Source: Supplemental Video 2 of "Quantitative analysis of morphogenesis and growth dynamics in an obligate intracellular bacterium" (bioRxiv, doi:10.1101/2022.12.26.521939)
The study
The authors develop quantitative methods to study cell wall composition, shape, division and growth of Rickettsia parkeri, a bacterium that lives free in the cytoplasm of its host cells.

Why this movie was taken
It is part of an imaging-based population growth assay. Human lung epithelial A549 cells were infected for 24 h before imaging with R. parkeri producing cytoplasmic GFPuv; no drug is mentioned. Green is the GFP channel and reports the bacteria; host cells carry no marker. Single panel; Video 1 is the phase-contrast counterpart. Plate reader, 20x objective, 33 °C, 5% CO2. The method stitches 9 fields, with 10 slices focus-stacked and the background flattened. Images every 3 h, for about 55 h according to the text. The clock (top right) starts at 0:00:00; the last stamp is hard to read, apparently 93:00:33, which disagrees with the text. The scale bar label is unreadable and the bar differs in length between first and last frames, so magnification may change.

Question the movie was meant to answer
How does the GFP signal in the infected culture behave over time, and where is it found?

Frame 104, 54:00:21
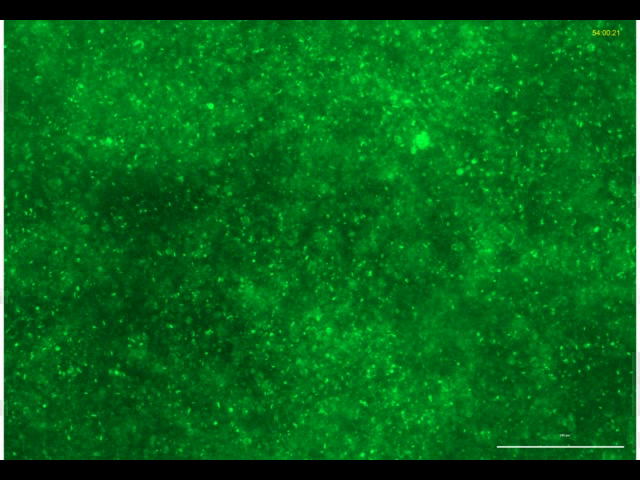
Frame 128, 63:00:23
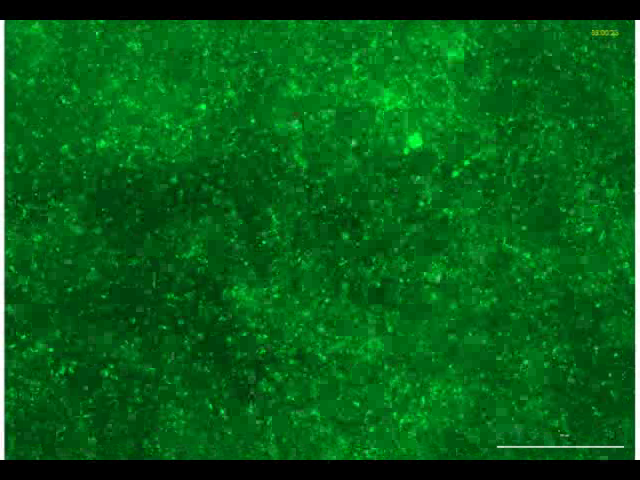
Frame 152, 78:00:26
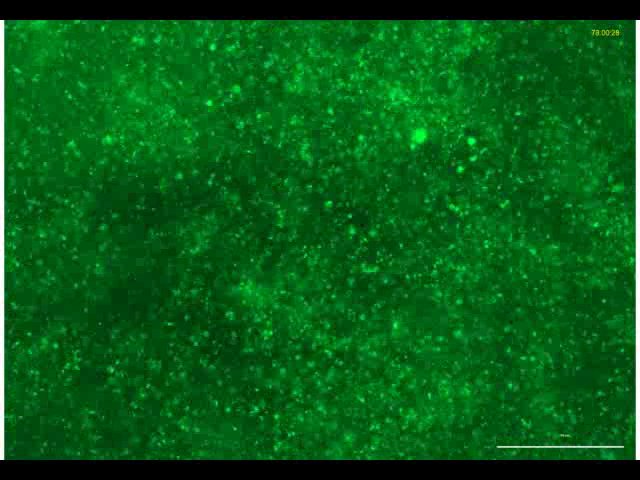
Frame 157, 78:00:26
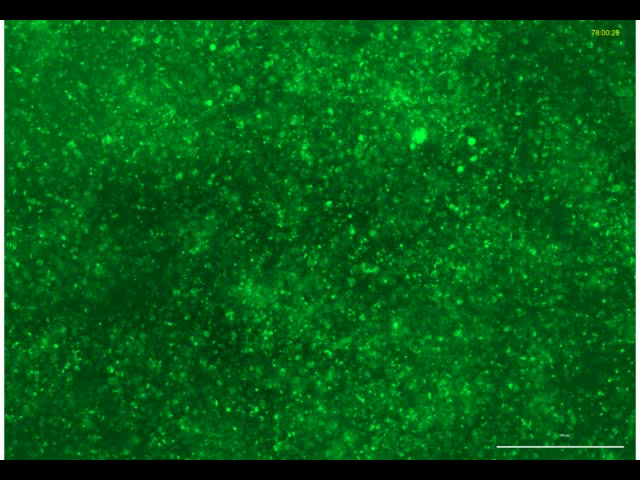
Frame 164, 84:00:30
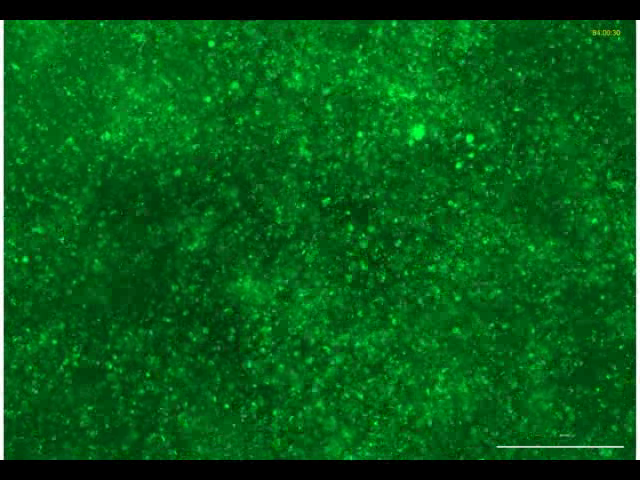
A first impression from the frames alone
Foci change from mobile to fixed as net growth ends. While signal rises, only about one focus in ten keeps its place over 3 h. Nearly half of the brightest do so around 54-63 h and about seven in ten late (notes), with many clusters shifting only with the whole field. The end of growth and the arrest of movement coincide, and host cells round up in the companion movie at the same time. Actin-based motility and metabolite supply both need a working host, so host death is a single explanation. Fixed foci might instead be larger bacterial groups or remnants that are easier to re-find than single rods.

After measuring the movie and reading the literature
Bacterial glow pattern freezes when host layer stills
In two of two filmed cultures followed long enough, the pattern of glowing Rickettsia reshuffles every few hours while the glow rises, then becomes fixed 1-7 hours after the glow peaks, at about the time the rounded host cells stop moving too.

No test of host death or of bacterial motility is possible in these movies: there is no viability dye, no actin marker, images are 3 h apart and a pixel is about 1.6 um, larger than a rod is wide. What can be tested is whether the bright pattern becomes fixed, and it does.

While green signal rises, the pattern is almost wholly remade every 6 h; after about 54 h it keeps its shape and mostly drifts as a whole. The codec was the first suspect, because old images ghost into new ones, so I compared frames 12 apart, where sharpness jumps as keyframes would. Fine-scale local correlation is at control level at 48-54 h (0.18 against 0.16), 0.40 against 0.15 at 54-60 h, and 0.62-0.64 late. Of the brightest hundred foci, 7% are refound at 42-48 h, 53% at 54-60 h and 70-78% late, chance 3-5%. Focus width rises only from 4.4 to 5.4 um. The change is not a clean switch: 24% are already refound at 48-54 h, and persistence was modestly above control at 30-36 h.

It repeats in 2 of 2 GFP movies that run long enough. Video 4 freezes one interval later (0.18 at 54-60 h, 0.39 at 60-66 h) and peaks later (57 h against 54 h), though it is partly saturated. Two BFP movies end too early to tell. In 2 of 2 phase movies the host texture is also remade, then locks. Half-heights are 55.0 h GFP and 57.6 h phase for GFPuv, 63.6 h and 61.1 h for GFPAa; the order reverses between strains, within the sampling error. Videos 3 and 4 overlay, with GFP on host clumps and a weak cell-scale match late (0.27-0.29). Video 1 would not register to Video 2.

The plain reading, inferred, is that the host layer rounds up and becomes still, carrying the bacteria with it. Death is likely but unshown. End of growth and arrest are close, not simultaneous: the peak precedes half-arrest by about 1 and 7 h in the two wells.

The passages of the paper I read do not discuss this. Fig 4 and Supplemental Fig 3 show host rounding and slowing curves, but Fig 4C still rises at 60 h, against a general end of growth at 54 h. Fig 5 and Supplemental Fig 4 were not viewed. A side finding: Supplemental Fig 3A panels labelled Vero show the Video 3 field, labelled A549.

Searches found no such timing in Rickettsia, but stillness in a collapsed culture is expected, so I score it low.

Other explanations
1. Codec ghosts create false persistence. For: ghosted clock digits; in-between-frame 3-h pairs reach 0.81-0.83 against 0.71 for keyframe-ended pairs. Against: the rise survives keyframe-only pairs and follows large real drifts. It biases the numbers but does not make the effect; 5%.
2. Larger late foci are easier to refind. For: width up about 20% in Video 2. Against: the jump is in the fine band and at fixed focus number; in Video 4 width is already 9.3-10 um at 48-54 h, before its arrest at 60-66 h. About 10% as main cause. Individual foci were not matched one by one for size.
3. Loss of bacterial actin-based motility, rather than carriage by moving hosts. Not testable: 3-h interval, about 1.6 um pixel, and host texture itself is remade before arrest. It may contribute.
4. Focus, stage drift or display scaling. Against: drift of up to about 20 px continues after arrest while local pattern is kept; seen in two channels and two strains. Under 5%.
5. Living cells packed into place by crowding. Not excluded without a viability dye; about 15-20%.

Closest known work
Nearest opened: the source preprint 10.1101/2022.12.26.521939 (passages and figures above): same cultures, growth curves and host rounding visible. Left as new: only the timing of pattern arrest against the signal peak and host stillness.
PMC4981112 (opened, passages): R. parkeri strain growth in Vero cells to 72 h by qPCR, about 91% infected at 72 h; leaves stationary and decline phases to future work; no motion.
PMC11796396 (opening returned only references, so known by search abstract): live imaging of RickA/Sca2 motility and spread; single-bacterium motility, not late arrest.
PMC12216324 (not opened, abstract): glutathione depletion of the host causes chaining and prevents proper actin-based motility; host dependence, different cause.
PMC8546998 (not opened, abstract): R. parkeri-induced apoptosis in tick cells; no motion.
PMC5708623 (not opened, abstract): Listeria goes from motile to non-motile vacuolar persistence; different organism.
That obligate intracellular bacteria stop growing when their host cells die is general knowledge.

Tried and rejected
Registering Video 1 to Video 2 over scales 0.30-0.60: no stable match, so foci and hosts could not be overlaid for the main movie. BFP Video 6: correlation near control throughout and ends at 54 h; a negative with no positive control, so uninformative. 3-h pairs as main evidence: rejected for codec ghosts, kept only for approximate times. The unscaled Video 1 comparison, which gave arrest one interval later (0.15 at 54-60 h), was replaced by the um-matched one (0.31). Pixel matching of Supplemental Fig 3A to Video 3 was not possible because the figure is not in the sandbox; that identity is visual.

